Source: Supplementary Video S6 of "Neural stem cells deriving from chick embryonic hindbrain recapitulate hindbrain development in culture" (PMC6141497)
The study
The authors dissociate hindbrains of stage 18 HH chick embryos (about 3.5 days) into single cells, culture them, and use growth-condition tests, live imaging, marker staining and cell sorting to study how neural stem cells from this region behave in vitro.

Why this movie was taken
It is part of the live imaging of cell aggregates early in culture. Hindbrains were electroporated in ovo at stage 15 HH with an mCherry plasmid, harvested at stage 18 HH, dissociated and seeded at high density (1.5 × 10^5 cells/ml), then filmed from one day later. Red is mCherry, marking cells that took up the plasmid; unlabelled cells are seen only in the grey transmitted-light image. Single panel, 10× objective, inverted confocal microscope. The methods state one image every 5 min for up to 18 h (the figure legend says 18–24 h); no clock or scale bar is visible in the supplied frames. Two red arrows drawn on the movie point to cell aggregates.

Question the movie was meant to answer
What happens over time to the cell aggregates, and to the cells in them, in this culture?

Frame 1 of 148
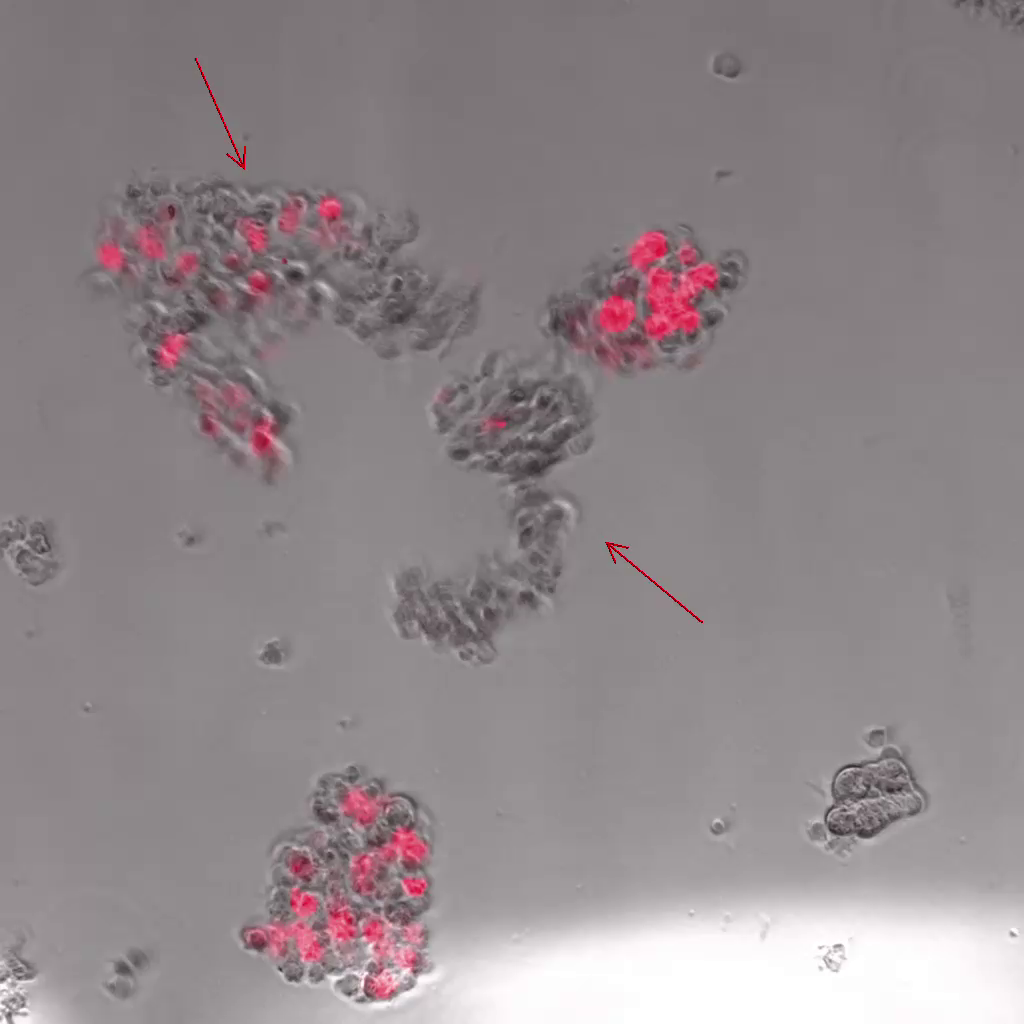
These are progenitor-rich cells from the stage 18 chick hindbrain, filmed a day after the tissue was broken into single cells. In the embryo, neuroepithelial progenitors form a polarized sheet held together by adherens junctions, largely through N-cadherin, and they divide at the ventricular surface. Dissociation removes that architecture, but embryonic neural cells are known to re-adhere when they meet, and dense seeding makes meetings frequent. The movie asks whether the resulting clusters stay put, fuse, compact, grow or shed cells.

At the start, most cells already sit in multicellular aggregates, with few singles between them. The clusters probably formed by re-adhesion, though incompletely dissociated fragments could contribute. Adhesion looks immature: the arrowed clusters are a bent, open mass and a hooked chain joined by a narrow neck to an oval cluster, and individual rounded cells remain distinct along ragged edges. Cohesive tissue under surface tension would tend to round up. One small cluster near the bottom right is already tighter and smoother-edged, so compaction varies.

mCherry-positive cells are mixed with unlabelled ones in several aggregates but nearly absent from the oval and hooked ones. That mosaic can help trace mixing if clusters merge; it marks plasmid uptake, not stem-cell identity.

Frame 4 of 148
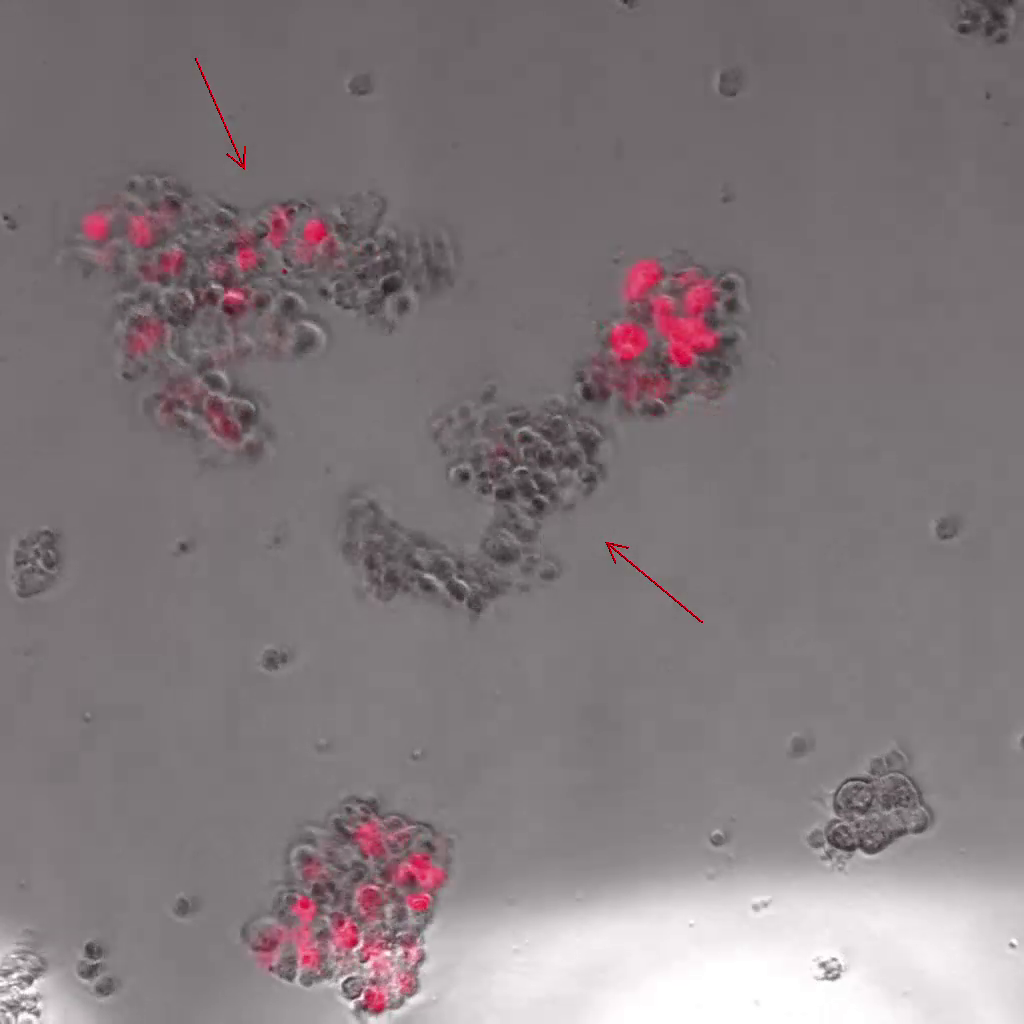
The hooked chain is swinging in toward the oval cluster it hangs from. Its free end rises and the gap between them narrows almost entirely within the first 5 minutes, then holds roughly steady for the next 10, while the short neck of cells still joins them. That is too fast for growth by division and faster than adhesion would be expected to zip a gap closed. A loosely attached chain pivoting passively on its neck is the likeliest reading; cadherin contacts and cortical tension could still help to hold it there.

Drift clearly contributes: whole aggregates shift and tilt, while the tight, smooth-edged cluster stays almost in place, probably because it is better anchored to the dish. The mCherry pattern in the bent mass is largely kept as it moves, so neighbours are mostly travelling together rather than mixing. The arm that points at the oval cluster draws back, so the gap between the two arrowed groups widens and they are not fusing. The mCherry-rich cluster sits against the oval one at a narrow point, but a firm junction cannot be confirmed.

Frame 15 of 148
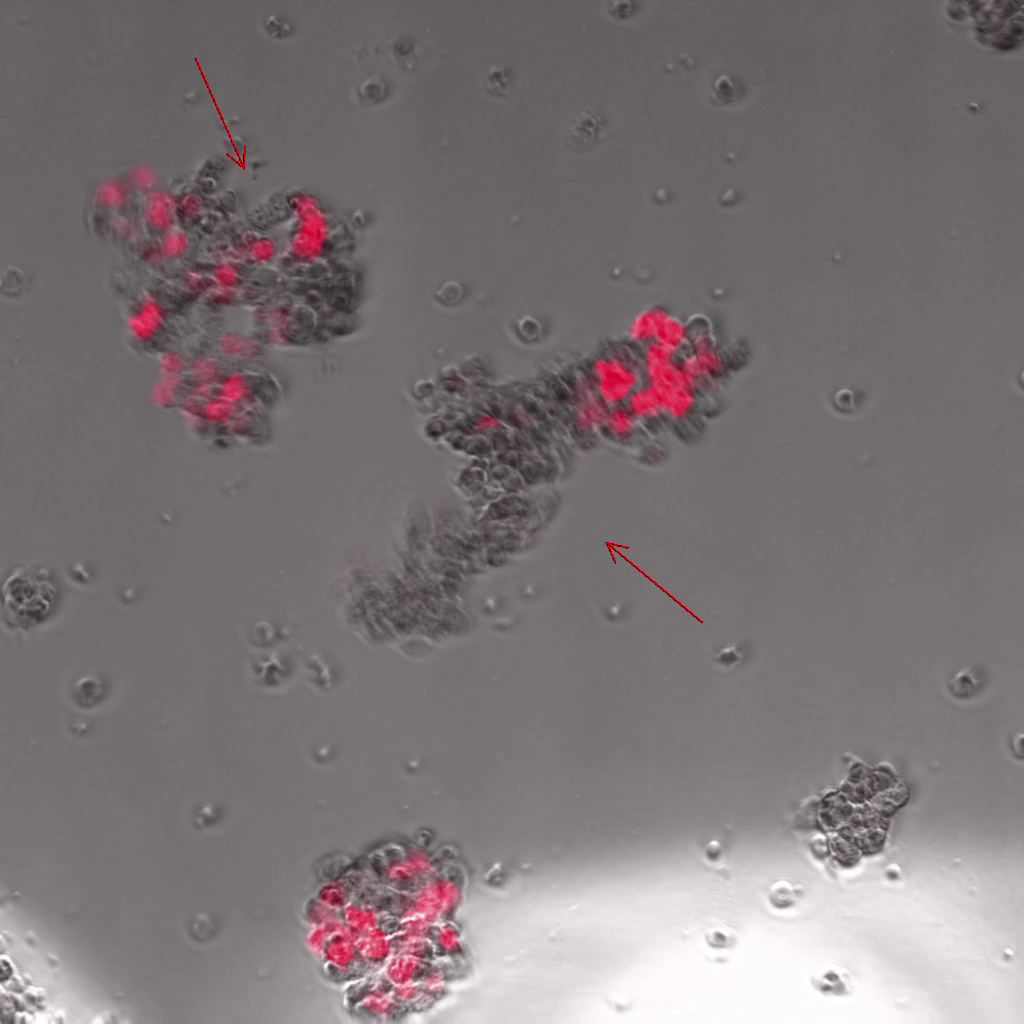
The oval cluster and the mCherry-rich cluster are becoming one aggregate. Their narrow contact widens into a broad bridge of cells within about 15 minutes, and for the remaining 40 the two move as a unit. Spreading cadherin contacts probably hold and widen the junction, although the clusters also tilt toward each other as it forms. mCherry-bright cells remain almost entirely on their original side, so the clusters have joined without yet mixing.

The hooked chain swings out, back in and out again, with motion streaks during scanning, which is the behaviour of a passive limb on a flexible neck. The neck never breaks and now looks thicker.

The upper arrowed mass does hold its change: its unlabelled arm bends down and stays tucked against the body, partly enclosing a gap. That gap is probably trapped space, not a polarized lumen. The lower mCherry mosaic also becomes rounder, consistent with cohesion and cortical tension. About three times as many single cells become visible, but the whole image sharpens over the same frames, so better focus or settling could explain this and shedding is not shown.

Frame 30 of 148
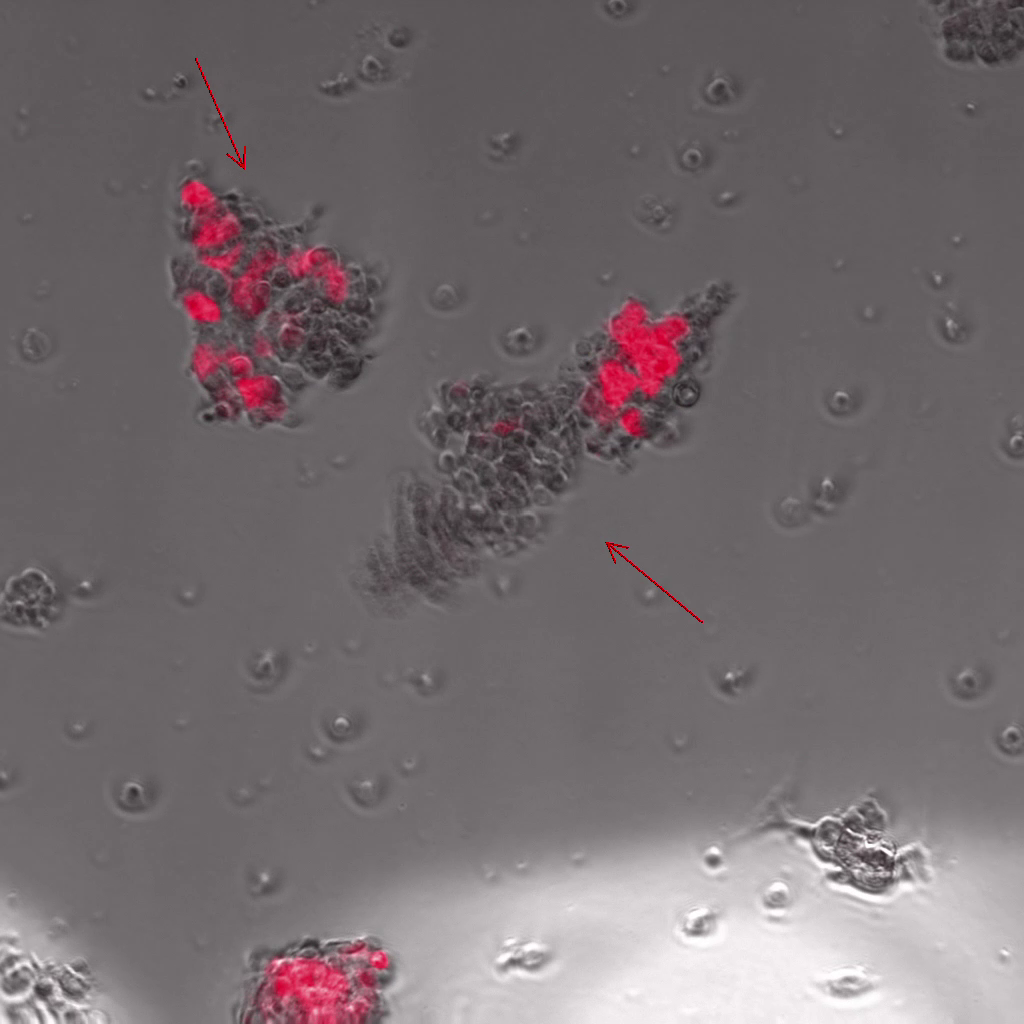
The upper arrowed mass is compacting from an open, armed shape into one denser aggregate. Over about 75 minutes its unlabelled arm swings loosely, then folds against the body; the internal gap closes and stays closed in the latest images. This supports trapped space rather than a lumen. Its outline shrinks by roughly a fifth, mostly in the second half. Swinging probably brings surfaces together, and cadherin adhesion with cortical tension then holds them. mCherry cells lie closer together but keep roughly the same order, so this is folding more than mixing, though some tilting may exaggerate the shrinkage.

The oval and mCherry-rich clusters stay joined, but their junction thins to a waist before broadening again, so the bridge is still remodelling. The hooked chain still swings on its neck.

The small anchored cluster behaves differently: its cell outlines blur into a few smooth, rounded lobes while thin processes spread out from its base on two sides. Its outer cells are probably gripping the substrate while its core compacts. The processes could be early neurites or migratory protrusions; without a marker, cell type stays open.

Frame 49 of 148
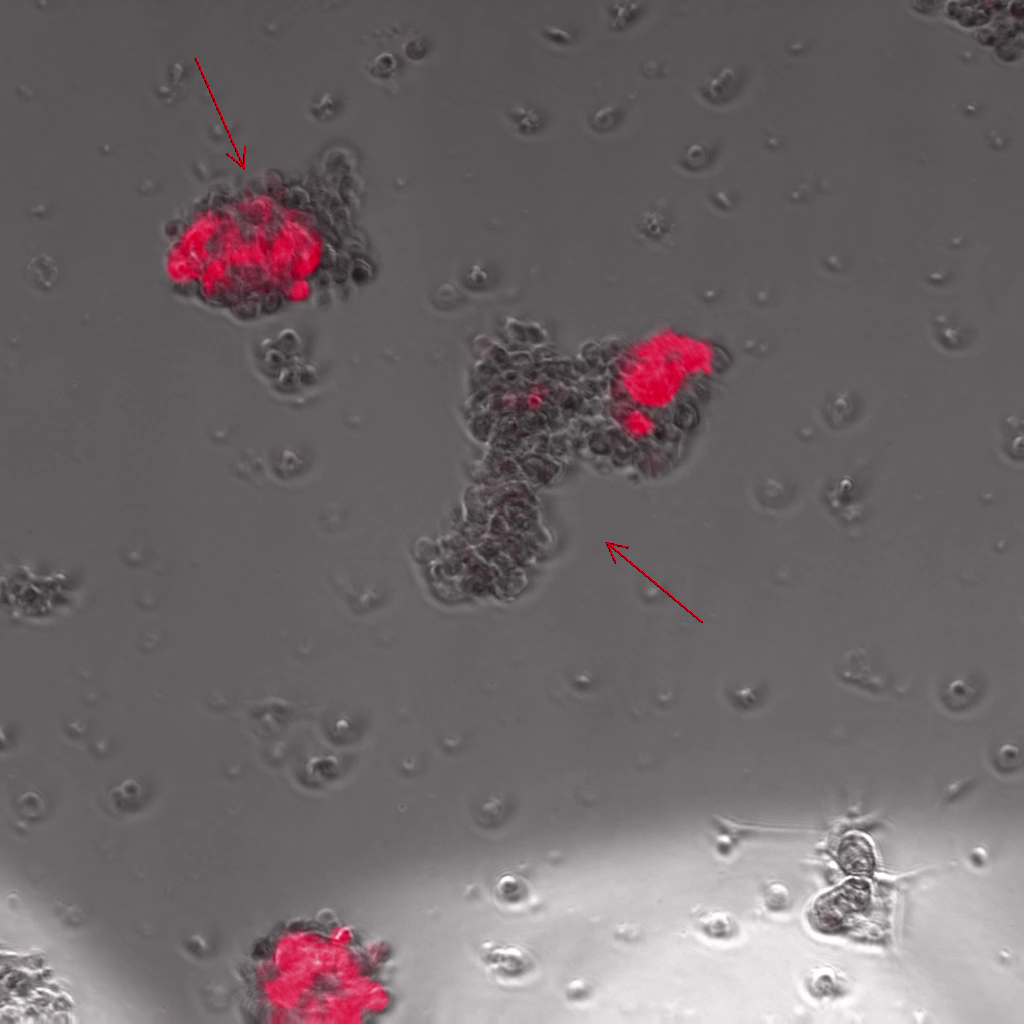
The upper arrowed aggregate folds its second arm away, and loses cells on the way. Within about 15 minutes the mCherry-bearing arm swings out of focus beneath the body, and the outline shrinks by about a quarter. mCherry cells that were spread over two arms now lie stacked in one dense patch with unlabelled cells around and beside it. Folding brought them together as a group, so cell sorting is not needed to explain the patch, and part of it is overlap.

As the arm folds, unlabelled cells draw out into a short tail at the opposite end. About 40 minutes later the main body rotates away and the tail stays behind as a separate clump. The clump barely moves afterward, so it was probably gripping the dish more firmly than it held its neighbours. This is the first clear shedding, although of a group rather than single cells.

The lower composite holds together: the oval and mCherry-rich parts share a broad junction again, and the latter rounds as its unlabelled tip disappears. The hooked chain still swings, but ends shorter and thicker.

The anchored cluster settles into two smooth lobes while a thin, straight process reaches a neighbouring small body. Its straightness suggests tension, probably from adhesion competing with contraction.

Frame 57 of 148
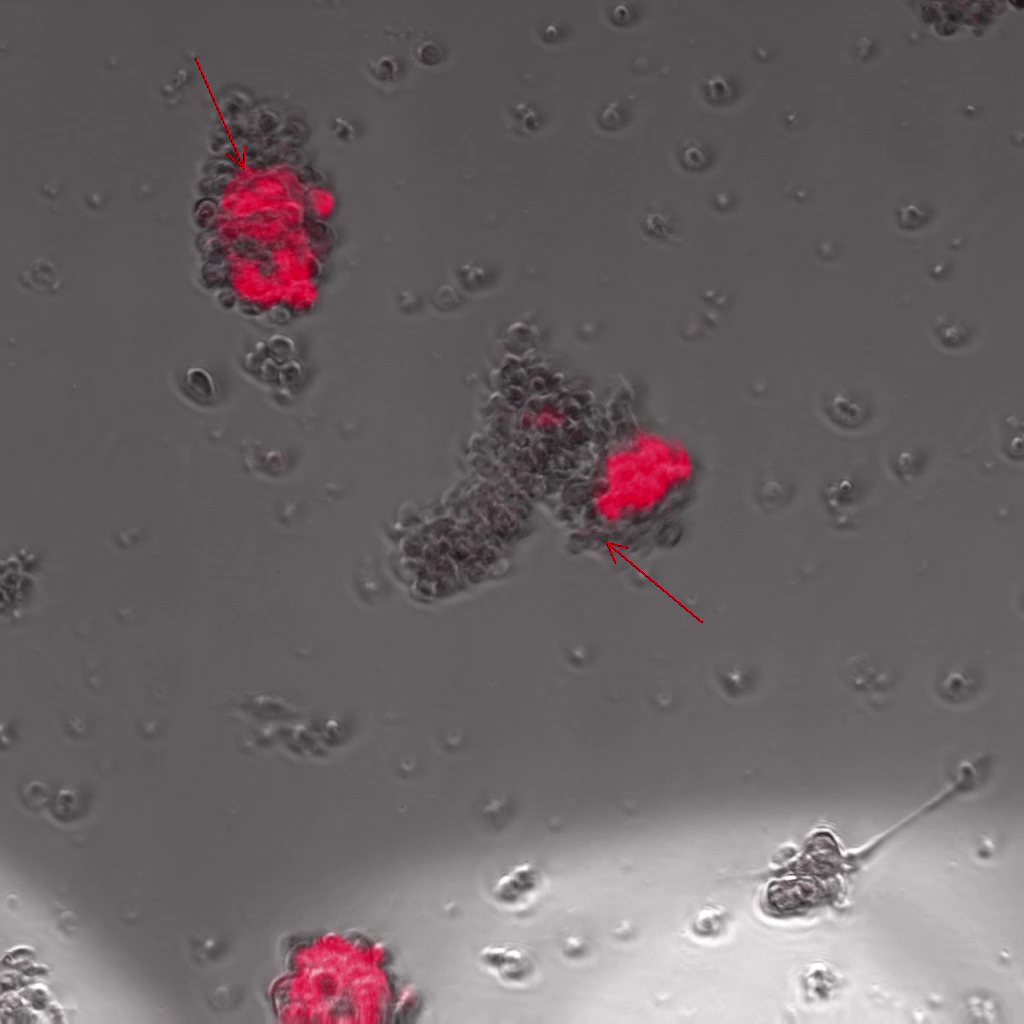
The upper arrowed aggregate now behaves as one cohesive body, turning through roughly three-quarters of a circle in about 40 minutes. Its unlabelled side sweeps beneath the mCherry-rich region and round to the top, so that separation is not just overlap, though it still does not show sorting. Fluid motion or cell traction could drive the turning. The aggregate sweeps over the shed clump without recapturing it, so contact alone does not guarantee adhesion; too little contact time or poor cadherin engagement could explain this.

The lower composite folds while staying joined: its mCherry-rich part swings toward the hooked chain, narrowing the angle between them, and the chain's neck is now a broad column. Two mCherry patches become continuous, possibly only through tilt.

The cluster I called anchored does move. It loses its earlier process and shifts away from a new, taut one ending at a distant small cell. Adhesion at that end and contraction probably tension it. A small body now beside the cluster may be its earlier contact, drawn in.

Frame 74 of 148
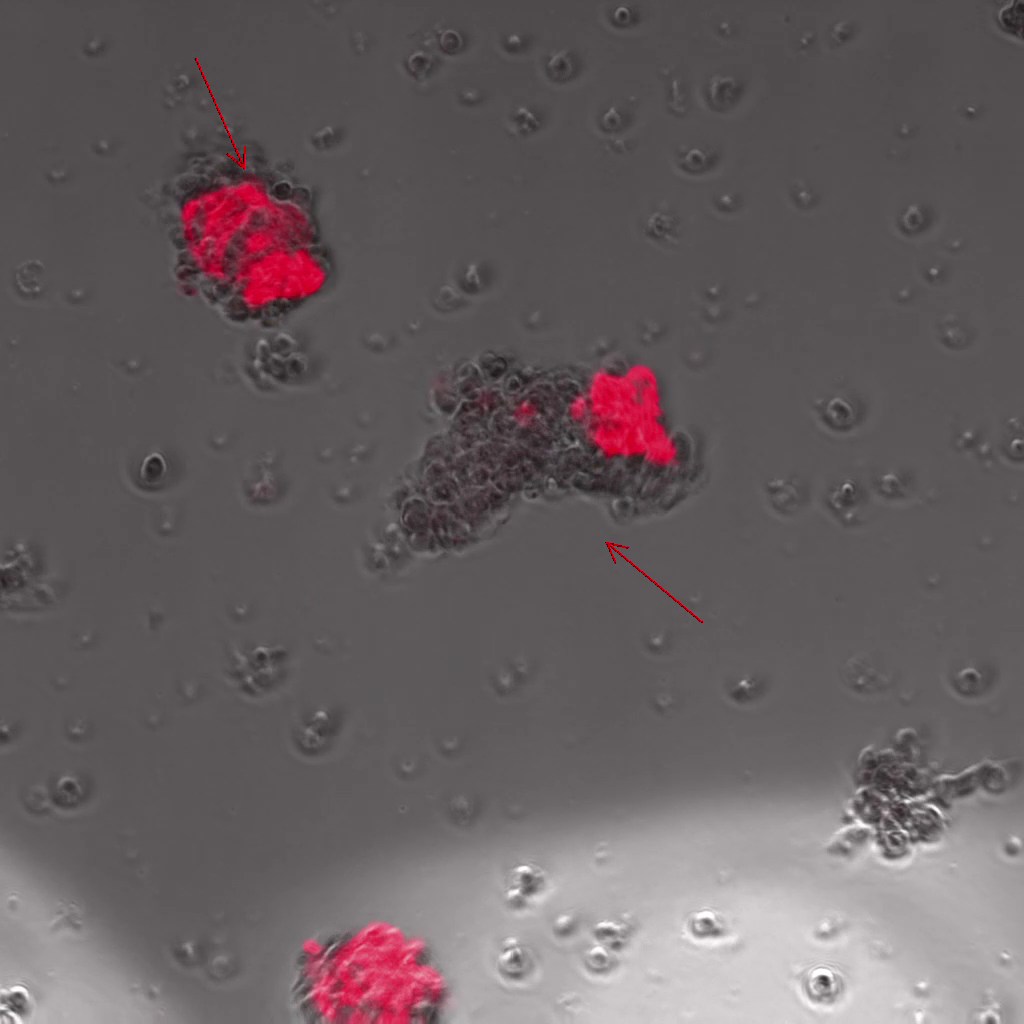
The lower composite is consolidating from branched to compact. Over about 85 minutes the mCherry-rich part swings back away from the chain, so its earlier approach was not locked in. Meanwhile the notch between the chain and the oval cluster fills, and the chain becomes the broad flank of one mass. Spreading cell contacts and cortical tension probably close such notches, though tilt may contribute. The mCherry patch keeps a sharp edge, so the parts have fused with little visible mixing. A few cells trail from the chain's tip.

The upper aggregate now mostly rocks rather than turns, and rounds up as its unlabelled cap shrinks from view. Cells may be drawing in, or the cap may be tilting out of sight.

The small cluster changes state. About half an hour in, its smooth lobes break up within roughly 10 minutes into separate rounded cells, so compaction is reversible; the cluster then flips and pivots while still tethered, as if its hold on the dish had given way. Only after that does it advance on the distant cell. Rounded cell bodies appear along the taut process, which ends as a short row of cells bridging the two. A trailing extension stretches out, then shortens just as the cluster advances furthest. This suggests contractile pulling limited by rear adhesion.

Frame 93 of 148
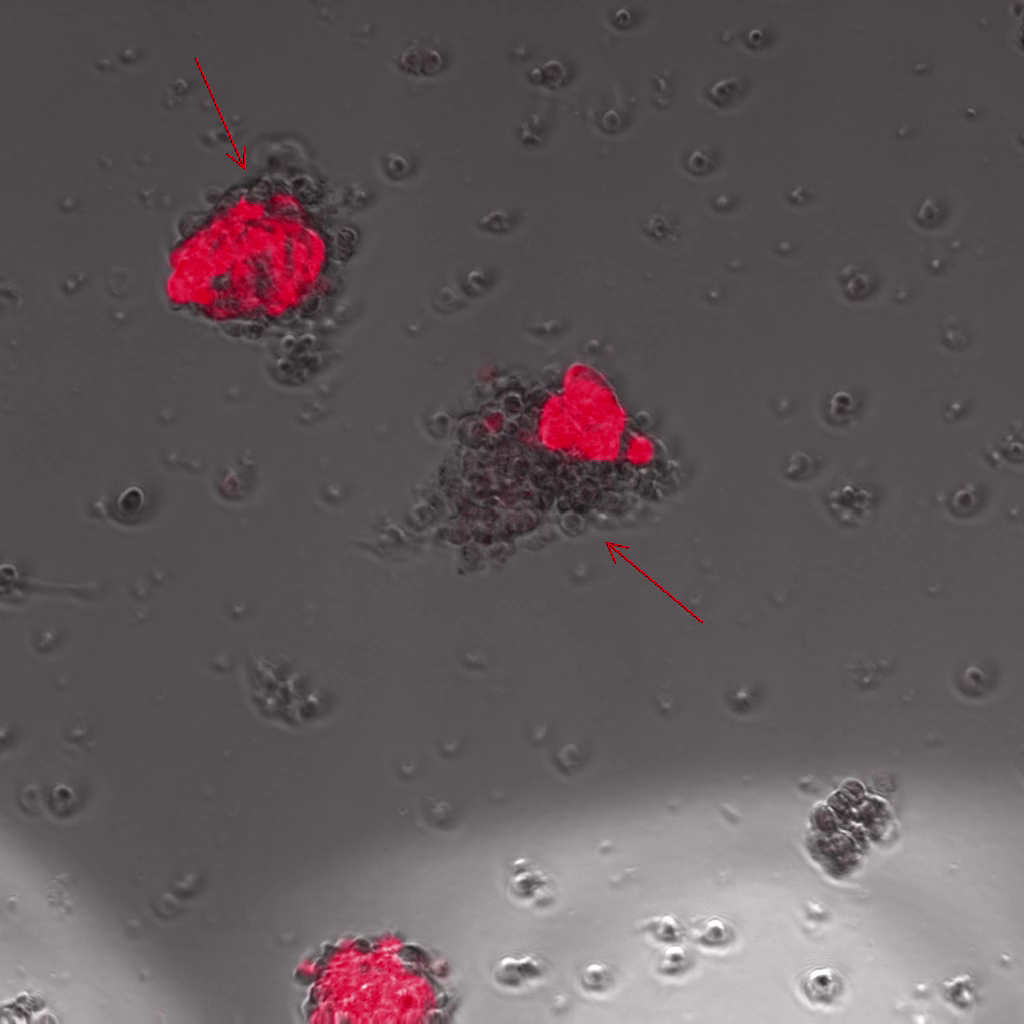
The lower composite is closing up into one mass, the clearest consolidation so far. Over about 95 minutes the chain limb draws in and the hollow beneath it fills, mostly in the second half, leaving a nearly convex body. Spreading adhesion and cortical tension probably drive this, though tilt can exaggerate it. The mCherry patch becomes smoother and more rounded but keeps its sharp boundary, so fusion still does not bring obvious mixing. The trailing cells at the chain's tip stay near their place as the mass withdraws and show thin processes, so substrate grip probably competes with cohesion there.

The upper aggregate resumes turning, through roughly half a circle, then partly swings back. Unlabelled cells form a loose fringe that now approaches the shed clump, but reattachment is not established.

The small cluster loses its link to its neighbour about 20 minutes in. The bridging row parts at the cluster's edge, and its two or three cells leave with the distant cell. Both sides spring apart over the next 10 minutes, the cluster by about two cell diameters, which is good evidence that the link was under tension. The two groups had come almost into contact, so pulling brought them together but adhesion did not hold, and cells of the bridge went to the partner. The cluster draws in its trailing extension and ends compact, without obvious processes.

